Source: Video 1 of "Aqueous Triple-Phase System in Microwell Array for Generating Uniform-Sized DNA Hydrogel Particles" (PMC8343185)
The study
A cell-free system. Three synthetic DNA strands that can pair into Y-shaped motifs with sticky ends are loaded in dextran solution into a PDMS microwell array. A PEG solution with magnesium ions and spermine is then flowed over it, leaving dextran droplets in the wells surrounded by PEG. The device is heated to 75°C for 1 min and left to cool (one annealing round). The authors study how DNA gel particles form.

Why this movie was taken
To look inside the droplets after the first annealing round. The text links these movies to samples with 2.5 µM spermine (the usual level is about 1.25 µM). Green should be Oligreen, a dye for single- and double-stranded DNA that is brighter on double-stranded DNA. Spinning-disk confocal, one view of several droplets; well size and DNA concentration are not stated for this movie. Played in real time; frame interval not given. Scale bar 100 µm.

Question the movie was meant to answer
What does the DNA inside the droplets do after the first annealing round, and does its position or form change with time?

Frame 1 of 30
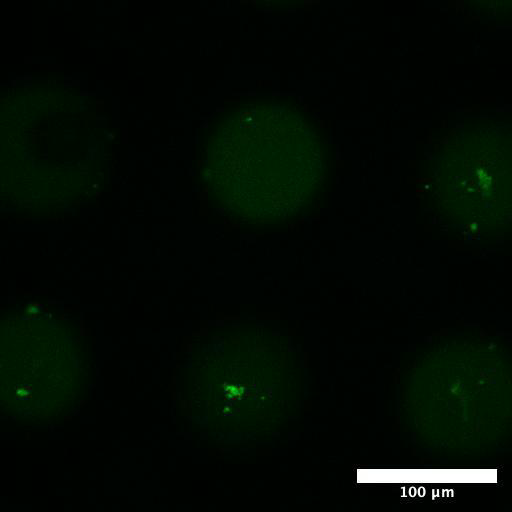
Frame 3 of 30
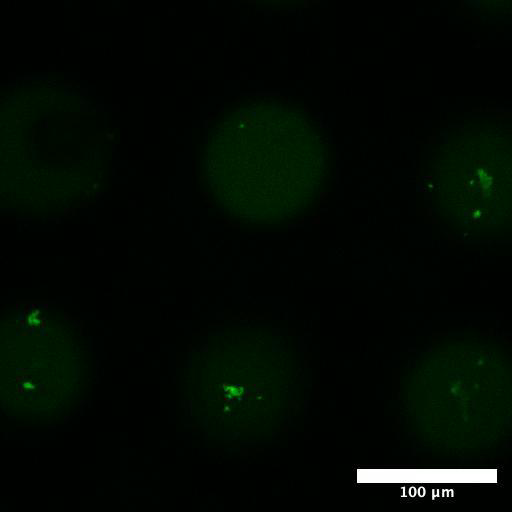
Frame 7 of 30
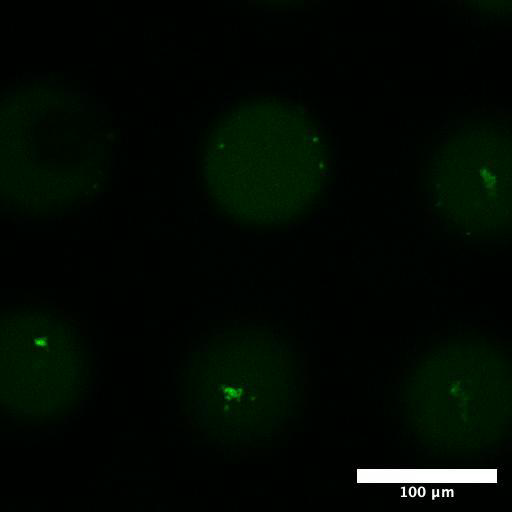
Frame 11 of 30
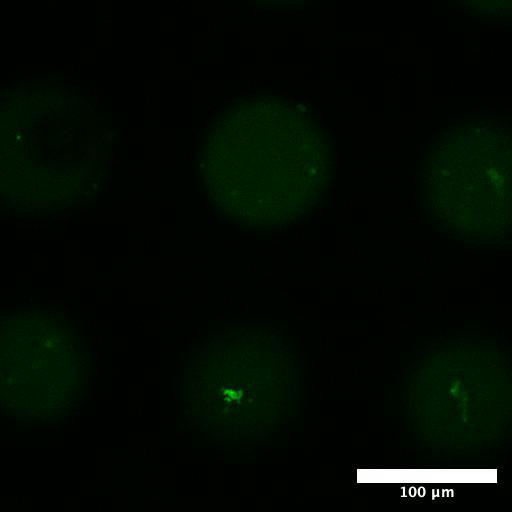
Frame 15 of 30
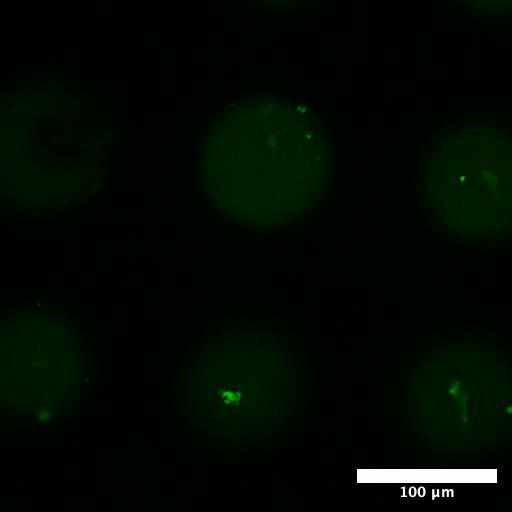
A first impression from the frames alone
A two-piece arrangement of gel recurs after about 27 frames, as if the same pieces completed one closed orbit. Seen: in frames 1-4 a large forked clump enters at the upper rim while a smaller compact piece moves inward from the opposite side and fades. In frames 28-30 a large ragged, notched clump again comes into focus at the upper rim, while a compact, sideways-elongated piece again moves inward from the opposite side and fades. Read by eye, frames 1-3 and 28-30 nearly match in the distance between the two pieces and in their phase; the whole pair is displaced by roughly 5-7 µm. The notes treat the late clump only as a new arrival. Inference: if these are the same pieces, the droplet carries gel on repeatable closed loops with a turnover of about 27 frames. That would be direct evidence of sustained recirculation rather than settling, one-way sweeping or new assembly, and would mean a few pieces can pass through the section repeatedly and be counted as many. Only one repeat is seen, and the path out of the section is not recorded, so coincidence is possible.

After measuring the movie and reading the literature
One DNA gel clump turns back inside droplet
In one of six droplets a pair of DNA gel clumps much like the first pair appears 25-28 frames later, but only one of eight inward-moving clumps there is seen to turn back outward, so a completed loop by the same clumps is possible and not shown.

Two tests that the claim needs could not be run: following a clump through the out-of-focus part of its path, and waiting for a second repeat. Other checks came out against a general orbit. The lag-26 peak occurs in 1 of 6 droplets, and the second movie shows no return. Of 36 inward-moving tracks counted over both movies, one turns back outward by the criterion used: 1 of 8 in this droplet, 0 of 11 in its neighbours, 0 of 17 in movie 2.

The resemblance noticed by the first reader is real but looser than described. The lower clump repeats after about 25 frames and the upper after about 27.5. Their spacing nearly matches, but when the upper late clump is as bright as in frame 3 the lower has almost faded. The lower clumps also arrive by different routes. The droplet's autocorrelation peaks at 0.31 at lag 26, on four overlapping frame pairs; two different clumps, visible together in frames 22-25, reach 0.45 at lag 8. Shared inward lanes can therefore mimic a return.

Shape supports one identity moderately. The late upper clump best matches the early one in four of seven frames tested (0.933-0.965, a consistent 50-60° turn). The other three score lower, and an unrelated clump reaches 0.929. The lower ellipse fits several pieces equally well.

What the first note missed is part of the path out. The early upper clump comes in from 55 to 24 px from the droplet centre by frame 8, then moves out to 33 px by frame 12 while it blurs and dims. That much exceeds 97 control runs; the next step, to 41 px at frame 13, only barely does. A second clump turns slightly. Sideways drift could contribute, because both move right and the top-middle droplet has crossing and outward motion. The turn fits recirculation, but the rest of the loop is unseen.

Neighbours mostly show capture: at bottom right an incoming clump joins the central cluster, and movie 2 shows convergence. The paper reports convective flow and fusion at the top centre and suggests thermocapillary convection. All six figures were opened and none plots flow or orbits, nor do Supplementary Figures 4-6. The nearest independent paper opened measured circulation in rehydrating dextran droplets with beads.

I judge carriage outward of some gel in this droplet about 75% likely, return of the upper clump about 45%, of both about 25%, and a shared 27-frame cycle about 7%. The cause was not tested. Little is new beyond one turning clump and one possible return.

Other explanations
1. Different clumps using the same inward lanes (about 55% for the upper piece, about 75% for at least one of the pair). For: M, Us and several small pieces enter and are not the matched pieces; M and L2 overlap at 0.45; L1's compact ellipse matches L2 at 0.966-0.969, no better than U1 frame 7 (0.969); L1 and L2 take different routes. Against: U2's ranked, rotation-consistent match to U1.

2. One-way transport and capture at the top centre, as the paper says (about 20% as the whole account here). For: 7 of 8 inward tracks here and all 28 elsewhere do not turn back by the criterion; at bottom right an incoming clump (7,444 at frame 23) joins the central cluster by frame 26; movie 2 pieces converge on a cluster; the dim central spot here rises from 2.8 to 8.8, though slow focus or shape change could add to that. Against: U1 turns away before reaching it.

3. Sideways drift across the section, not a vertical roll. For: U1 and M both drift right near the turn; in the top-middle droplet only 3 of 11 tracks move inward and several move outward; the droplet is cut by the image edge, so its centre is a fit. Against: U1's blur and dimming indicate a change of depth. About 20% for the turning.

4. Focus or droplet-shape change. The top-middle section grows 15%, the lower-left shrinks 6%. Opposite and slow; below 5%.

5. Repeated or spliced frames, saturation. No jumps; 0-2 saturated pixels per frame. About 1%.

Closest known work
PMC8343185 (source, opened): same movie; convective flow and fusion at the top centre. Not reported: a clump turning back, or a return of like clumps after 25-28 frames.

PMC6538919 (nearest independent paper; key passages opened): bead tracking in rehydrating dextran droplets with PEG shows 'volcano-pattern circulation within the droplet' and a stagnant centre. Same: circulation inside a dextran droplet. Differs: rehydration, µL droplets, no DNA gel, no heating.

PMC7918038 (key passages opened): vortex-like particle motion in an evaporating water droplet, attributed to a temperature gradient. Differs: water in air, no gel.

PMC6189759 (not opened; title and start of abstract): review of thermocapillarity in microfluidics.

Left as new: one clump seen turning back, and one possible return.

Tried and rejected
A single 27-frame cycle for the pair: the lower piece aligns at about 25, the upper at about 27.5. Shape correlation as proof: cross-identity scores reach 0.93-0.97. Autocorrelation as proof: different pieces M and L2 reach 0.45. M as U1 returning: U1 is at (53,340) in frame 12 moving away, M at (46,418) in frame 14. A common period in neighbours or movie 2: none. General turning back: 1 of 36 inward tracks over both movies. 'Well above noise' for U1's outward leg at frame 13, as I first wrote: withdrawn, since it barely exceeds the control maximum. Following L1 after frame 5: lost in noise.

